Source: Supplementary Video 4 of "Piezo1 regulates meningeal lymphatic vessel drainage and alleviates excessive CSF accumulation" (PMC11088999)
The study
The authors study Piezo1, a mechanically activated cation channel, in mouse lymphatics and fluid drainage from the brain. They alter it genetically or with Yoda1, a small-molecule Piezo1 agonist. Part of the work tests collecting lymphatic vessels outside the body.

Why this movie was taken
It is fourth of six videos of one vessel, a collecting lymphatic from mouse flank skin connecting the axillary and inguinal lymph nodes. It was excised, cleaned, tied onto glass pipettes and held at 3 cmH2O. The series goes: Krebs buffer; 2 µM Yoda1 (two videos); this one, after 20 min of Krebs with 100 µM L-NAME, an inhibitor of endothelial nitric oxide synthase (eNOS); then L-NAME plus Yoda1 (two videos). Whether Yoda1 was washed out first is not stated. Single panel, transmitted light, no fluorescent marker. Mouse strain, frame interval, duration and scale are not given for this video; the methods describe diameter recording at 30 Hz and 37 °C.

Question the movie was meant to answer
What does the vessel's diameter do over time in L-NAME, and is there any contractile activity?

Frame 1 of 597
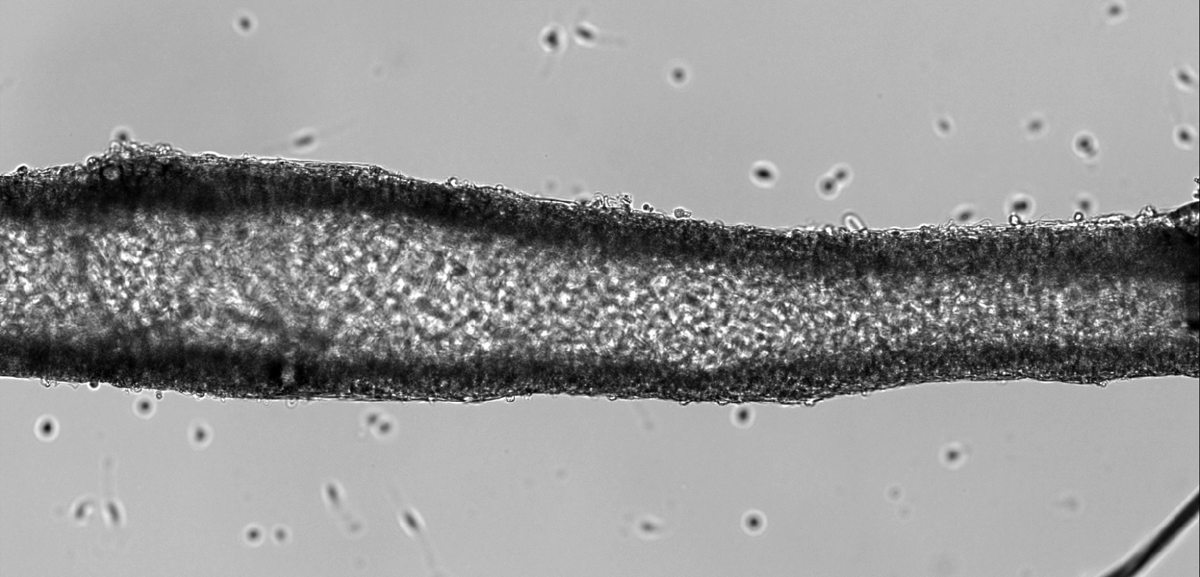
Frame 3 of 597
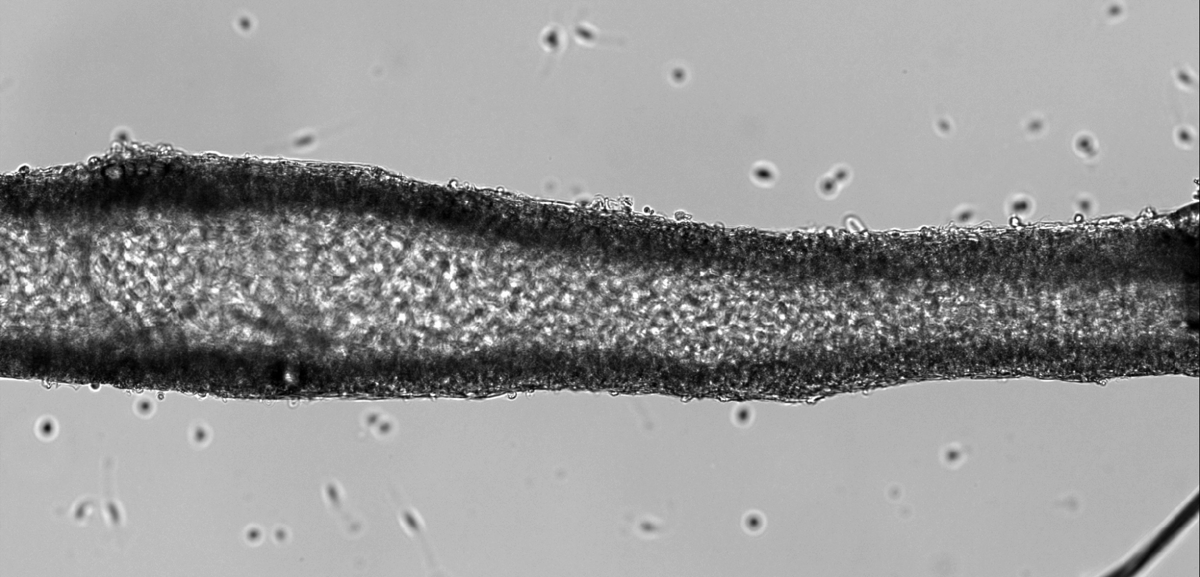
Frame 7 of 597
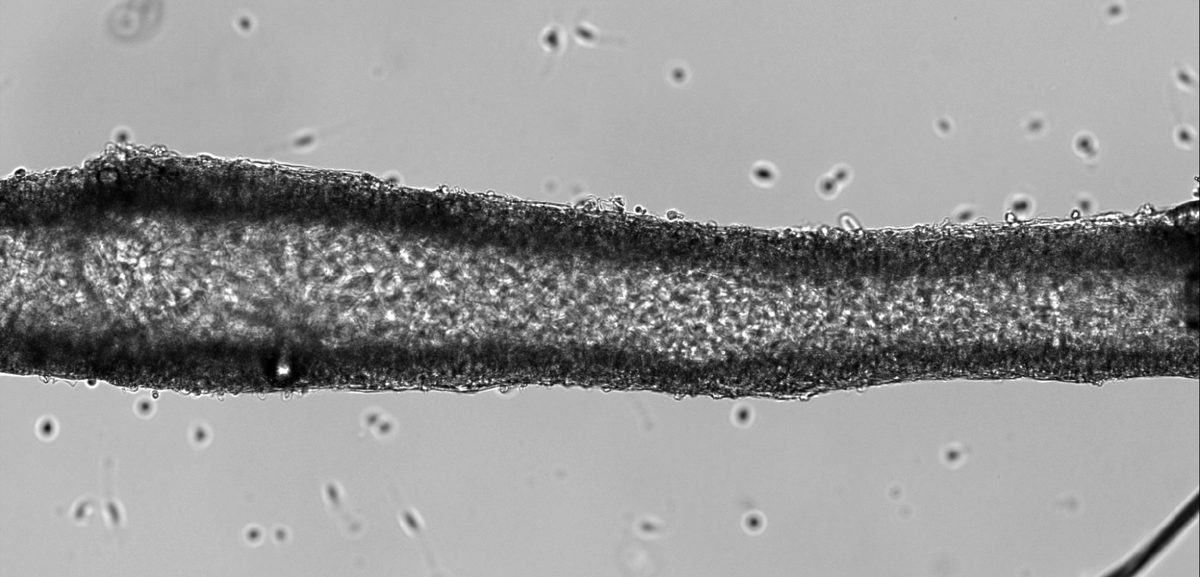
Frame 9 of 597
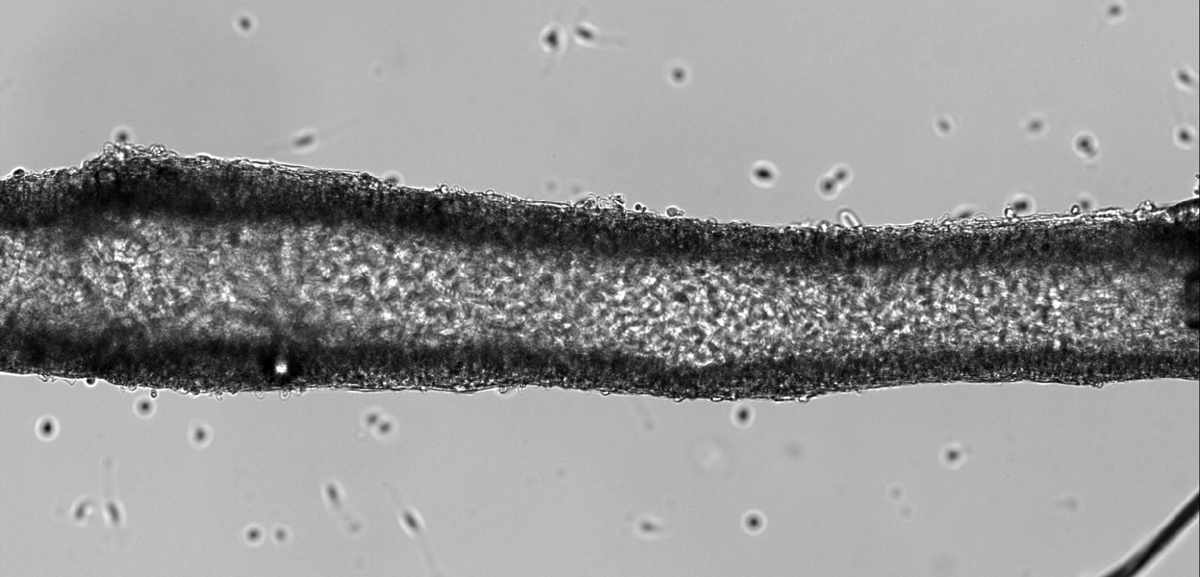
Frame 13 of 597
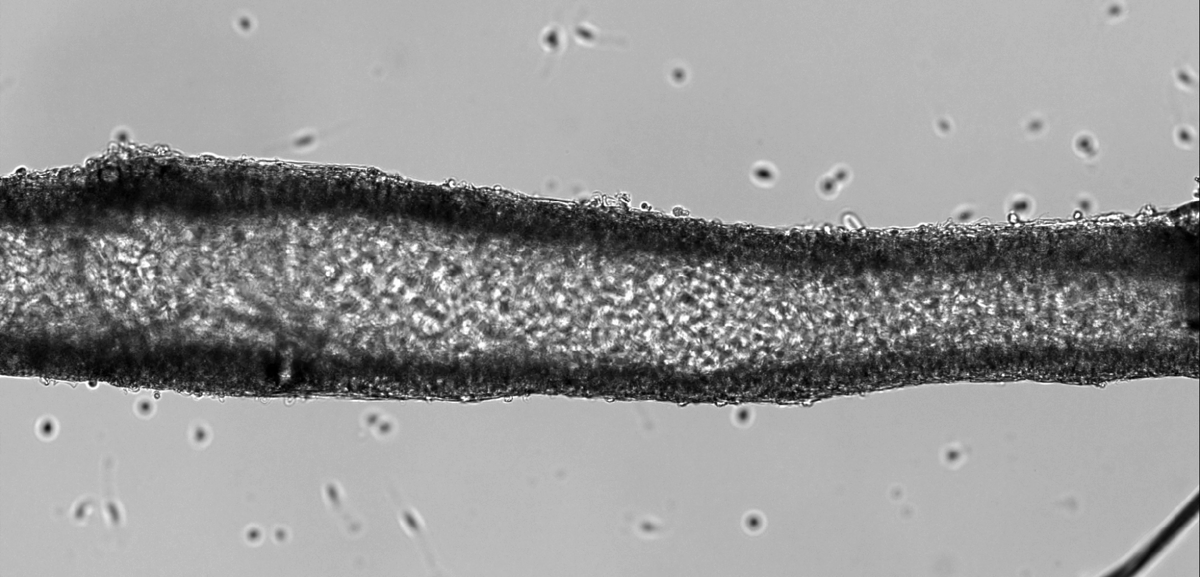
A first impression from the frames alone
The delay along the wall is long and depends on recent firing history. The narrow stretch leads the broad half by about four frames in nearly every beat. The lag grows when beats crowd together and nearly vanishes after the one pause. A fixed cable delay would not do this, so partial recovery of excitability at a weak junction is a reasonable inference. The lag also seems long for the electrical conduction reported in lymphatic muscle, although frame interval and scale are not given. Fluid pushed from one segment into the other could distort wall timing and mimic part of the delay.

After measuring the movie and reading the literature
Two vessel segments slip out of step once
In one isolated mouse lymph vessel the narrow half beats before the broad half; once, when the narrow half sped up, the delay grew until the broad half missed a beat, restarted almost in unison, and fell behind again over about five beats.

First, what could not be settled. There is one slip, in one vessel, recorded only as wall motion. It occurs in 0 of 5 other movies of the same vessel. No calcium, voltage or pacing test is available, and my simple coupled-clock models fitted poorly.

What is seen is clear. The narrow stretch moves before the broad half in 46 of 47 paired beats, by a median 4.3 frames in a 13-frame beat, and each wall shows it alone. The delay is graded along the vessel. Between frames 195 and 250 the narrow end speeds up to a beat every 9.7 frames, the lag climbs from 3.9 to 5.6, and broad-half beats shrink from 16 to 8 px. The narrow beat at about frame 257 then fades near x=450 and the broad half does not contract. The "pause" is therefore one beat missed by the broad half alone. The next beat is almost simultaneous everywhere, with the broad half ahead by 0.55 frame (0.20-0.88). The lag then regrows as 1.1, 2.1, 3.4, 4.5, 5.2.

The observation stands, with one limit: over all V4 beats lag and interval correlate weakly (-0.22), because the post-drop beats break the relation; without them it is -0.52. V5 and V6 agree; V1 does not.

A fixed delay fails. Recovery of excitability explains the run-up. Its memoryless form fails just after the drop: 0 of 24 matched beats had a lag as short as 1.1, and 0 of 57 as short as 2.1, though later beats match. Recovery with memory predicts those beats one at a time to within 0.7 frame, but run freely regrows too little. So it remains a serious rival, at about 35%.

I lean, at about 50%, to a broad half (or vessel beyond the left edge) that can start beats itself and is usually captured by the narrow end. The main support is one beat with a sub-frame lead, plus three beats that drift as a free 11-frame clock would. The Yoda1 movies have short lags, but their apparent broad-first beats are not resolved (0 of 6), so I no longer count them. Fluid shift does not by itself explain a missing contraction, but may help couple the halves.

The lag is already present in plain Krebs. The paper reports diameter, tone, amplitude and frequency, not propagation. The nearest opened paper, PMC7600536, has two pacemaking sites near tied ends and, without connexin45, failed spread. What is left as new is one growing-lag, drop and relock sequence: a new case of a known kind. Calcium imaging at both ends during pacing would decide the cause.

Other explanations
1) Recovery of excitability at a slow junction, Wenckebach-like, without a second pacemaker (about 35%). For: recovery time falls 8.3 to 4.7 frames as lag rises 3.9 to 5.6, then a beat fails; V5 and V6 share the trend. A form with memory tracks the later beats one step at a time. Against: a memoryless form fails. At matched recovery, 0 of 24 other beats had a lag as short as 1.1 and 0 of 57 as short as 2.1; but 3 of 27 matched 3.4 and 7 of 13 matched 4.5, so the mismatch is clear for only the first two matched beats. The memory form run freely from the -0.4 lag regrows only to 3.5 (observed 5.2), and the V4-only fit predicts 3.5 for the 1.1 beat. Recovery of 13.5 frames was never sampled in the fast movies, so the prediction for the -0.4 beat is an extrapolation.
2) Fluid shifted between halves, mimicking or triggering delay (about 10%). For: the broad half widens during the dropped narrow beat, mixed with its refilling. Against: it does not by itself explain a missing contraction. Fluid stretch as part of the coupling is untested.
3) Fixed cable delay (below 3%): lag -0.4 to 5.6 within V4 alone.
4) Tracking or frame artefact (below 2%): each wall shows it, and 49 against 48 is a count.
5) L-NAME as cause of the lag: not supported; V1 in Krebs has 3.6. Whether L-NAME favours the drop is untested (one event).

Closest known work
PMC7600536, nearest (opened, passages): control mouse lymphatics have at most two pacemaking sites, mostly near the tied ends, one usually dominant; waves at 7-10 mm/s; loss of connexin45 gives many pacemakers, slower waves and failed spread. Same: two possible leading sites, failed spread. Left as new: lag growing beat by beat, one drop and relocking, in a single spontaneous episode; not seen in the passages read.
PMC12148206 (opened, passages): rat mesenteric vessels, direction switching and incomplete waves under pressure or flow steps, with and without L-NAME; it cites variable entrainment between lymphangions (McHale and Meharg 1992, Crowe 1997, Zawieja 1993; none opened). Differs: imposed pressure or flow; no lag-history analysis seen.
PMC5147819 (opened, passages): theory of refractory, stretch-sensitive, synchronising oscillators.
PMC12425481 (opened, passages): isolated vessels typically have one initiation site unless damaged or uncoupled.
PMC6771293 (connexin45, 2018): not in the open collection.

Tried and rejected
Rejected: tracking or frame artefact; fixed delay; L-NAME as cause of the lag; memoryless recovery for the first matched post-drop beats. Not rejected: recovery with memory. Withdrawn as evidence: V2 and V3 broad-first beats (point estimates 1 of 12 and 5 of 13), since none is resolved against the narrow half (0 of 6); the left edge is resolved in 1 of 6. The broad interval of 13.1 frames before the restart is also withdrawn: the usual 13 frames is a driven interval, so the match shows little, and a free 13-frame clock misfits the next beats. Poor oscillator fits; a check may also misindex the first beat. Lag near x=100-200 discarded, wall motion tiny. Speed not firm: if V4, like V1, spans about 2 min, the lag is about 0.9 s over perhaps 0.7-1 mm, about 1 mm/s (inference, no scale bar).

